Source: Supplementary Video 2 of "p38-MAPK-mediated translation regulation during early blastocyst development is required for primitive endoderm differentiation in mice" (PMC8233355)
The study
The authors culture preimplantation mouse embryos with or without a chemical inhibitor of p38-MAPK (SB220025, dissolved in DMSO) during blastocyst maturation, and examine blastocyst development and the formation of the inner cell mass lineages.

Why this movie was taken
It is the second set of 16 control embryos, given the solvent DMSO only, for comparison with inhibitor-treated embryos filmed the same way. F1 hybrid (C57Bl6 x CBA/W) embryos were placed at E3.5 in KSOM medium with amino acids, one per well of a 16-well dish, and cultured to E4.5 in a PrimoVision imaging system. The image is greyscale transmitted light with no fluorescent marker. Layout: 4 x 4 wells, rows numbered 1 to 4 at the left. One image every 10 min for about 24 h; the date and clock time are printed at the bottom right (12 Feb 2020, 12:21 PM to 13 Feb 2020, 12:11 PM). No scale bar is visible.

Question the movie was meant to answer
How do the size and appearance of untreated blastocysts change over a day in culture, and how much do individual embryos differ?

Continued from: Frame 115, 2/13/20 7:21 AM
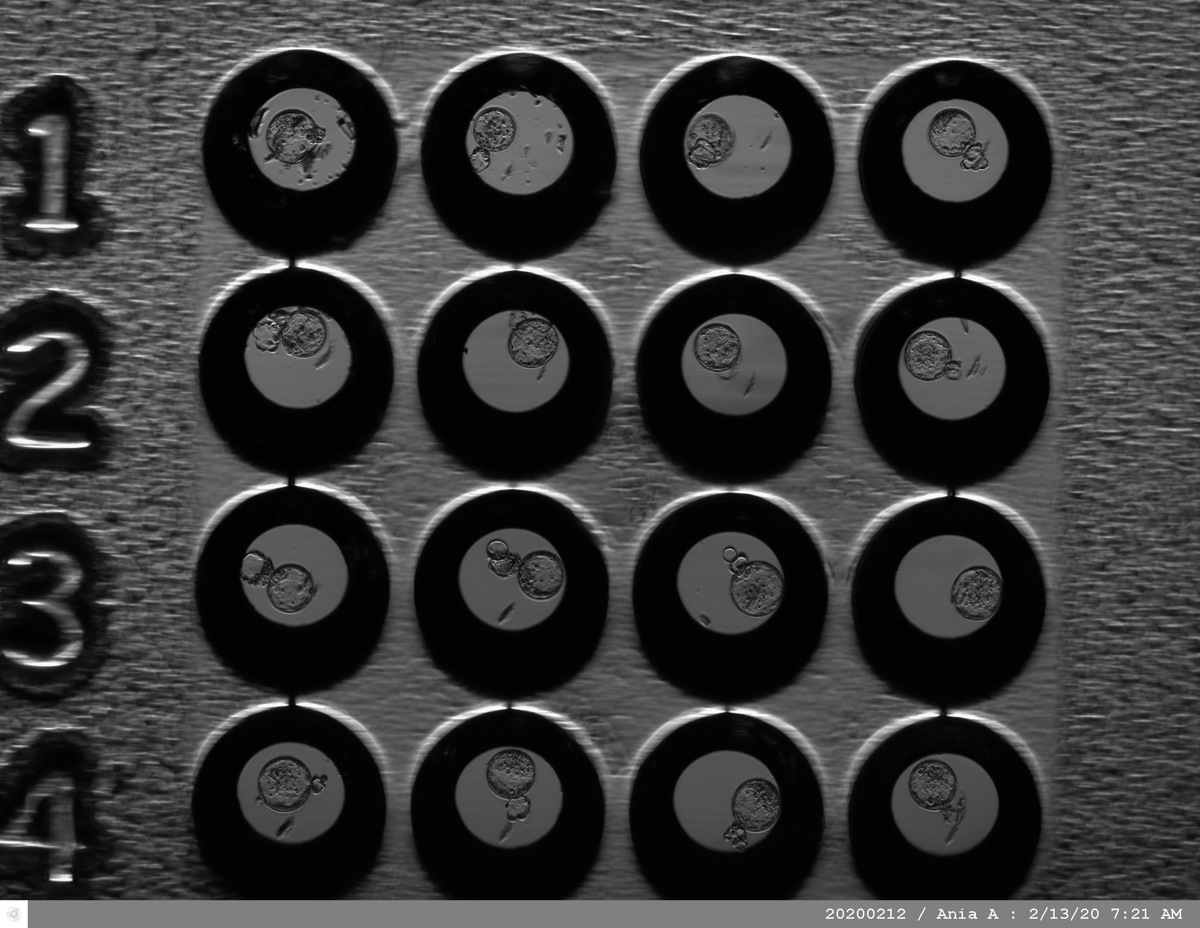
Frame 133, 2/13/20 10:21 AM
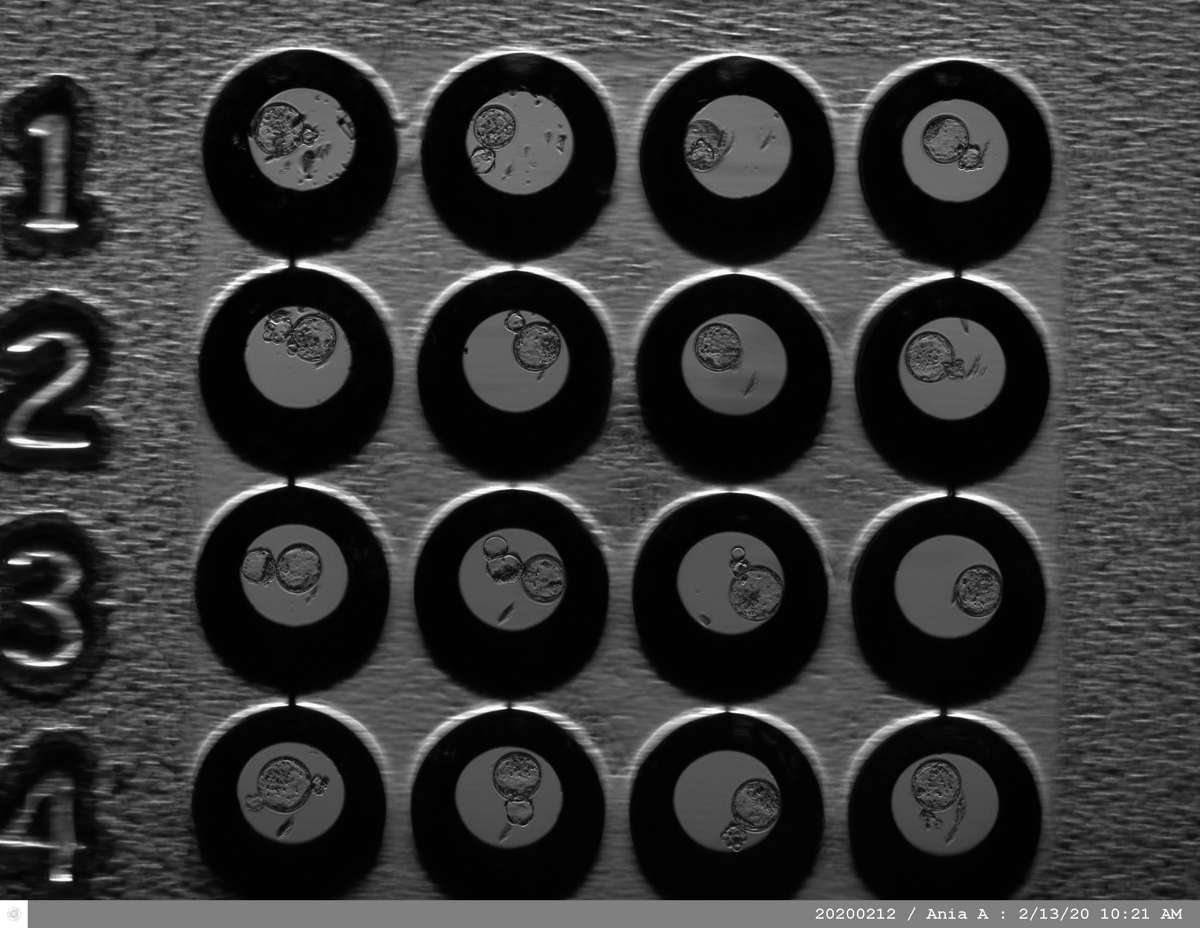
Herniated trophectoderm keeps cycling between deflation and refilling, each embryo in its own rhythm. The vesicle on the first embryo of row 1 is large at 8:01 AM, collapsed at 8:11 AM and rounded again by 9:01 AM. The hernia on the first of row 2 shrinks at 7:51 AM, swells by 8:51 AM and shrinks again by 9:21 AM, and the fourth of row 1 does much the same. The second embryo in row 1 smooths its coarse hernia into a rounded vesicle by about 9:21 AM, and the lobed hernia of the second in row 4 rounds up. In each case the hernia fluid changes while the embryo nearly fills its zona.

The first embryo of row 4 steadily enlarges the bump on the side opposite its existing hernia into a lobed protrusion, which suggests a second breach in the zona. More than one outlet could divide the pressure and slow escape, though that is a guess. The second embryo in row 3 widens the inner lobe of its hernia while the outer lobe stays a smooth sphere.

The second in row 2 shows its hernia as a distinct vesicle from 9:51 AM, perhaps partly through coming into focus. The third in row 2 shows only faint, folded material at its edge, and no embryo has escaped.

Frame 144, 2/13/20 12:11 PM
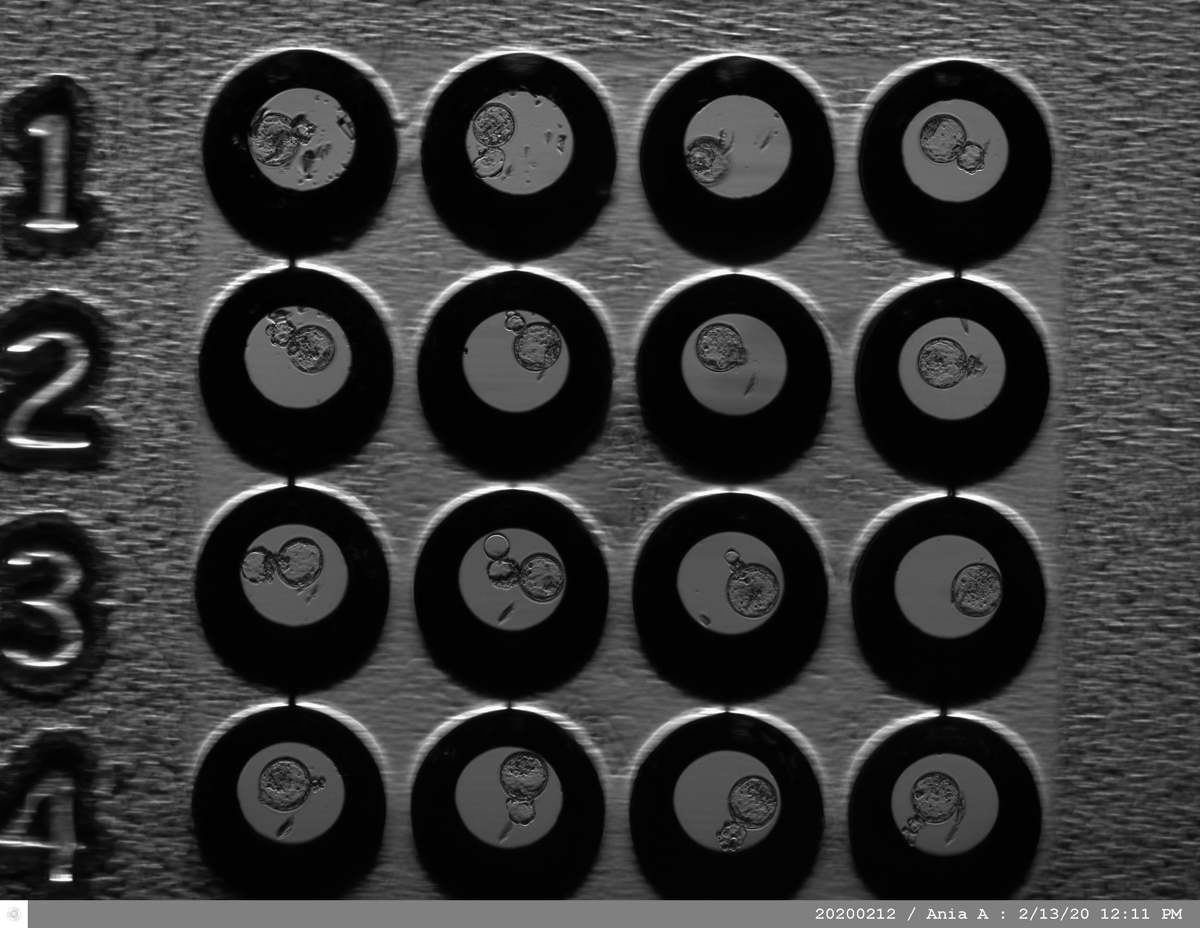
The blastocysts end the day still caught in their zonae, with trophectoderm hernias that fill and empty. The first embryo of row 4 gives the clearest case: the protrusion opposite its first hernia balloons to a large vesicle by 10:51 AM, shrinks from 11:01 AM and is almost gone by 11:31 AM, when the main cell mass also draws back from the zona on that side. The embryo barely turns, so a second breach that inflated and then emptied, with some blastocoel fluid lost too, explains this best.

The hernia on the second embryo of row 1 grows and becomes more folded, the one on the first of row 2 shrinks again at about 11:20 AM, and the outer lobe on the second of row 3 stays smooth and thin-walled. The fourth of row 2 moves toward the middle of its well with its hernia attached. The third of row 2 now shows a dark edge bulge, probably a hernia coming into view. The fourth of row 3 still shows none. Smoother areas in the first of row 3 and fourth of row 1 are probably blastocoel.

Over the day, these controls share expansion and partial hatching but differ by hours in timing. None has visibly escaped, and lineage formation remains unreadable without markers.

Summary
Each mouse blastocyst is a sealed epithelial sac. Its trophectoderm is known to pump sodium inward, water follows (PMC3617173), and the resulting pressure stretches the wall and the zona. The embryos swelled steadily: the typical outline was about 10% wider by 2:51 PM, 19% by 7:31 PM and 25% by 4:21 AM, then level. If they are spheres, that roughly doubles their volume.

Small protrusions, probably trophectoderm pushed through narrow zona openings, appeared from the first hours. The third in row 1 had one by 1:01 PM, and most embryos had one by about 6 PM. They grew into hernias overnight. Both hernias and main bodies lost fluid suddenly, often within ten minutes, and regained it over half an hour to two hours. Clear main-body collapses struck the fourth in row 1 (4:11 PM), the fourth in row 3 (8:21 PM), the second in row 4 (12:51 AM) and the fourth in row 4 (5:11 AM). By 12:11 PM next day nearly all carried a protrusion, the fourth in row 3 showed none clearly, and none had visibly escaped.

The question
The movie answers this largely. Compared with 12:21 PM, embryos at 12:11 PM next day are about a quarter wider, and most have changed from compact, enclosed spheres to figure-eight or lobed shapes. The 1:21 AM frame shows the transition.

Individuals differ strongly. The third in row 3 goes from among the smallest to among the largest, widening by about 40%, while the second in row 1 and third in row 1 hardly widen. First protrusions range from about 1 PM to the early morning, and the fourth in row 3 has at most a brief bulge before 6:20 PM. Without a scale bar, and with rolling, debris on the first in row 1 and coarse texture, absolute volume and cavity size stay uncertain. The movie cannot show a p38-MAPK effect or lineage formation.

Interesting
1. Collapse is fast and refilling slow, in the hernia, the main body or both. Often the hernia empties while the embryo still fills its zona, as if the neck throttled flow; in the second of row 4 (12:51 AM) and first of row 4 (11:31 AM) the main body shrinks too. In other figure-eight hatching mouse blastocysts outside collapses were common and inside ones not seen, using a stricter size cut-off (PMC5383253). I am confident of the cycling, less of the cause. Faster three-dimensional imaging with membrane and blastocoel dyes, with or without ouabain, could track the fluid.

2. The first embryo of row 4 opens a second outlet opposite its first hernia (about 6:21 AM to 11:31 AM). Two outlets could share the pressure and keep either from widening. I am fairly confident of the second breach, but its effect is a guess. Zona thickness imaging, or drilling one versus two holes, would test it.

3. Nearly all embryos protrude through narrow sites, yet none escapes. Local zona breach without general thinning could trap them, or the recording may simply end too early. Figure-eight hatching is reported to finish less often than wide-slit hatching (PMC5383253). The lack of escape is clear, the reason a guess. Longer filming, zona thickness measurements, and protease inhibition or controlled widening of the hole could test it.

